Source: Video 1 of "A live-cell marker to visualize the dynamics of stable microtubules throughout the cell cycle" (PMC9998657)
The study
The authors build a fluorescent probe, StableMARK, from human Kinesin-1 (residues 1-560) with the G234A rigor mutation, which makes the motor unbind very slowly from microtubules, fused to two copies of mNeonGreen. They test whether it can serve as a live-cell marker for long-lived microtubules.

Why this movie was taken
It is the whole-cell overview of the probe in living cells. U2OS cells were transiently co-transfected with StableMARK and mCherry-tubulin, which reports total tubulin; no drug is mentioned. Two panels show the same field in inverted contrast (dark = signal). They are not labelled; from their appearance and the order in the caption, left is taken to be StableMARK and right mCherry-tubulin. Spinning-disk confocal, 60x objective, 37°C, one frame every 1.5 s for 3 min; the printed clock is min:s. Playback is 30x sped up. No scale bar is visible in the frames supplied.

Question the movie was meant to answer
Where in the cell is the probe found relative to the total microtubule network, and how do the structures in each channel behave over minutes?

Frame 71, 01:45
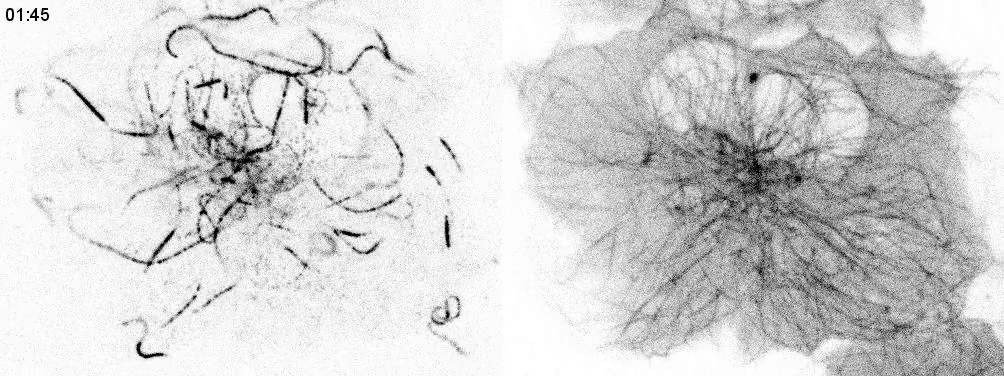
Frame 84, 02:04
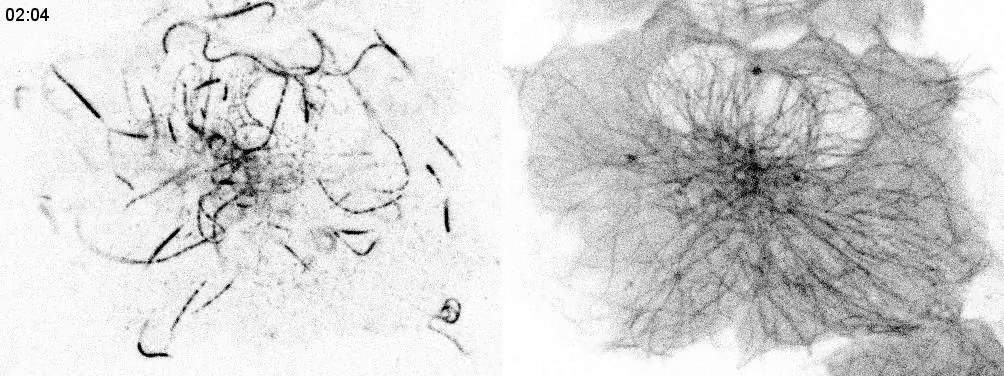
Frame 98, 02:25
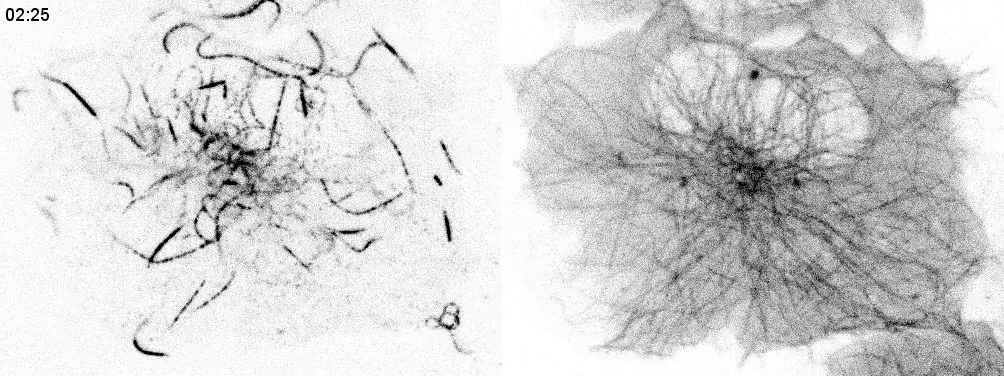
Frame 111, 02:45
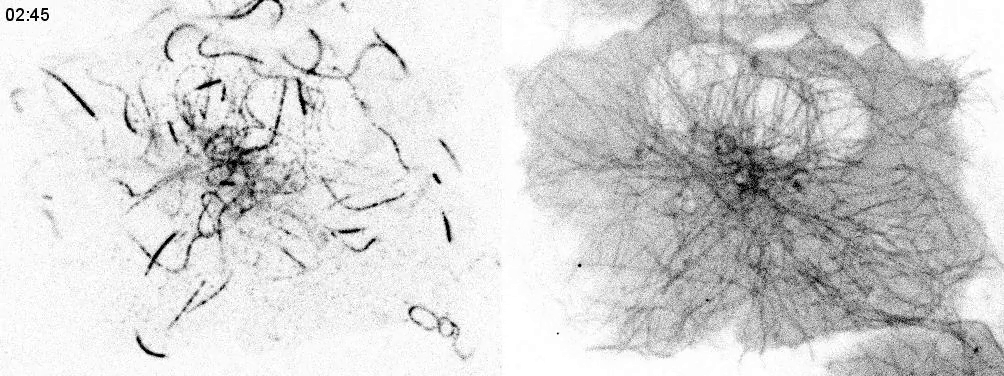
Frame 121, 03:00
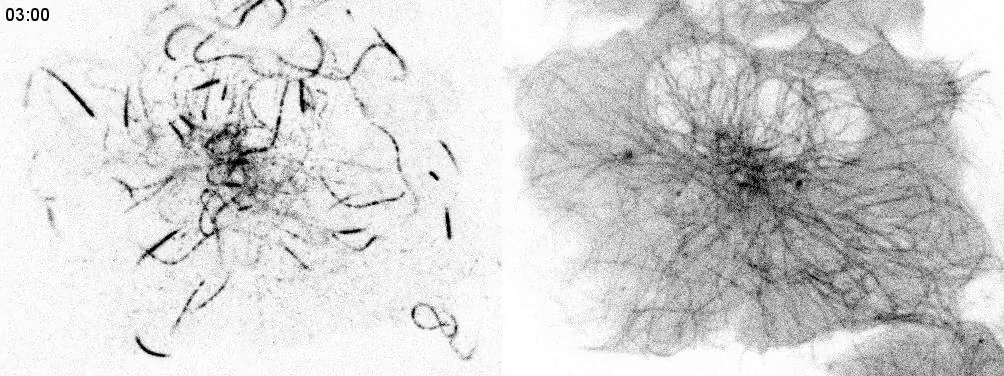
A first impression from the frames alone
The two apparent new ends of a buckled microtubule do not run back after the gap opens. Seen: the return arm buckles at about 01:47, a gap appears by 01:50, and a stub and a freely bending outer piece both remain for the rest of the movie with no obvious progressive shortening. Established: a newly exposed plus end without a GTP cap usually depolymerises within seconds, whereas minus ends are often more stable. Inference: if this is a real break, stability belongs to the whole lattice rather than to a cap at the original tip, so breakage would multiply long-lived microtubules instead of destroying them. Rigor kinesin on the lattice could itself confer this stability. The outline looks nearly closed again around 02:24-02:28, so the gap could be defocus or the pieces could have come back together.

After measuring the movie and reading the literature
Microtubule stub stays put after gap opens
In one event, a gap opens in a buckled, marker-coated microtubule and the short stub left behind does not shrink for 70 seconds, but its end sits where the bright coating already stopped, so the movie cannot show that this is a freshly broken end, and the source paper already reports breakage and stable cut ends.

What the movie cannot decide comes first. There is no depth information, no end marker, and the tubulin channel is too crowded to show even the stub. So whether the filament truly broke, and which kind of end was left, is untested. The count is one event in one cell, with one of two ends measurable.

A long marker-coated microtubule curves round the right of the nucleus, and its return arm runs smoothly into a brighter piece that crosses a neighbour. From frame 66 the arm buckles, and at frames 73-76 a gap appears.

The stub does not run back. Its tip lies at 23.0 +/- 1.2 px along its axis before the gap and 22.7 +/- 1.2 px in the 70 s after; the fitted loss is 1-2 px. When shrinkage of 0.05 px/s or faster is imposed on the same profiles, the tracker recovers it, and a retreating coated end is plain elsewhere in the same movie: the hook tail shortens from 114 to 38 px, by shrinking, sliding or both.

But the stub tip is not clearly a new end. The bright coating stopped there in most frames before the gap, though not sharply in frames 21-26. What is lost is the faint stretch beyond, from 69 to about 42 grey levels within two or three frames. If the filament broke at its kink, some 25 px next to the stub vanished almost at once.

Several measurements cut against a simple story. The path between two speckles lengthens before the gap, as separate filaments might, but it was nearly as long at frame 20, so I no longer lean on it. At frames 93-97 a line seems to rejoin stub and arm above background, but by a route of 122 px against 70-82 px before. Tubulin signal in the gap does not fall at once. In the top hook, a dim stretch imitates a gap. I put a true break at about 40%, parting at an existing boundary at 30%, and an unseen continuous filament at 30%.

The source paper already covers the general point. It shows spontaneous breaking (Fig. S3B), partial depolymerisation (S3C), and 48% of 119 laser-cut coated filaments stable at both ends against 52% with a shrinking end (Fig. 6C). In Video 7 the one thick cut filament keeps its edges. Lattice-wide stability therefore holds for about half of cut filaments in that test, and this event neither extends nor contradicts it. Buckling-linked breakage is known elsewhere. The result is ordinary.

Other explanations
1. Separate filaments, or a pre-existing joint, that parted (~30%). For: the brightness step at the stub tip mostly precedes the gap; the path between two speckles lengthens from 71 to 87 px over frames 60-72. Against: that path was already 77 px at frame 1 and 83 at frame 20, then 69 at frame 31, so the late lengthening is a return to earlier values and may be tracing error or slack in depth; the line is smooth.

2. Continuous filament, gap out of focus or too faint (~30%). For: line above null at 93-97; a dim stretch mimics a gap in the top hook; tubulin in the gap does not fall at once (41.5 to 38.2). Against: signal otherwise stays low to the end; the linking route is 40-50 px too long. Tubulin decides nothing: the stub itself (17.8-22.9) is within nulls (12-29).

3. Rigor kinesin itself stabilises the ends: untested here. The paper argues minimal effects at low expression; reviewers raised the concern. Not exclusive of the above.

4. Splice, drift or global dimming: excluded at this scale.

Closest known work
PMC9998657 (source, opened): same probe, cell line and question; breaking shown, and fate of cut ends counted. Left over: a 70 s record of one stub after a spontaneous gap, which adds no new principle.

PMC13159159 (opened, passages): kinesin-driven buckling breaks microtubules at high curvature in vitro, rare breakage in PtK2 cells; no stable-subset marker.

PMC7611741 (opened, passages): motors break capped GDP microtubules in vitro, some breaks with buckling; AMPPNP-bound, non-walking motors did not cause breakage. No live-cell breaks.

PMC13345139, PMC7280784 (abstracts only): CLASP and lattice repair. Jiang 2014, Walker 1989, Infante 2000: only as cited in the source and reviews.

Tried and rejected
Tubulin kymograph along the stub axis: stub not above null. Automatic speckle-to-speckle tracing: jumps to the neighbour at frame 73 and is unreliable in frames 1-25, so repeated with waypoints; this removed my earlier argument that pre-gap lengthening favours separate filaments. First synthetic shrinkage control failed, corrected in a check. Top hook as second break: faint link remains. Outer-piece tip: another filament crosses it.

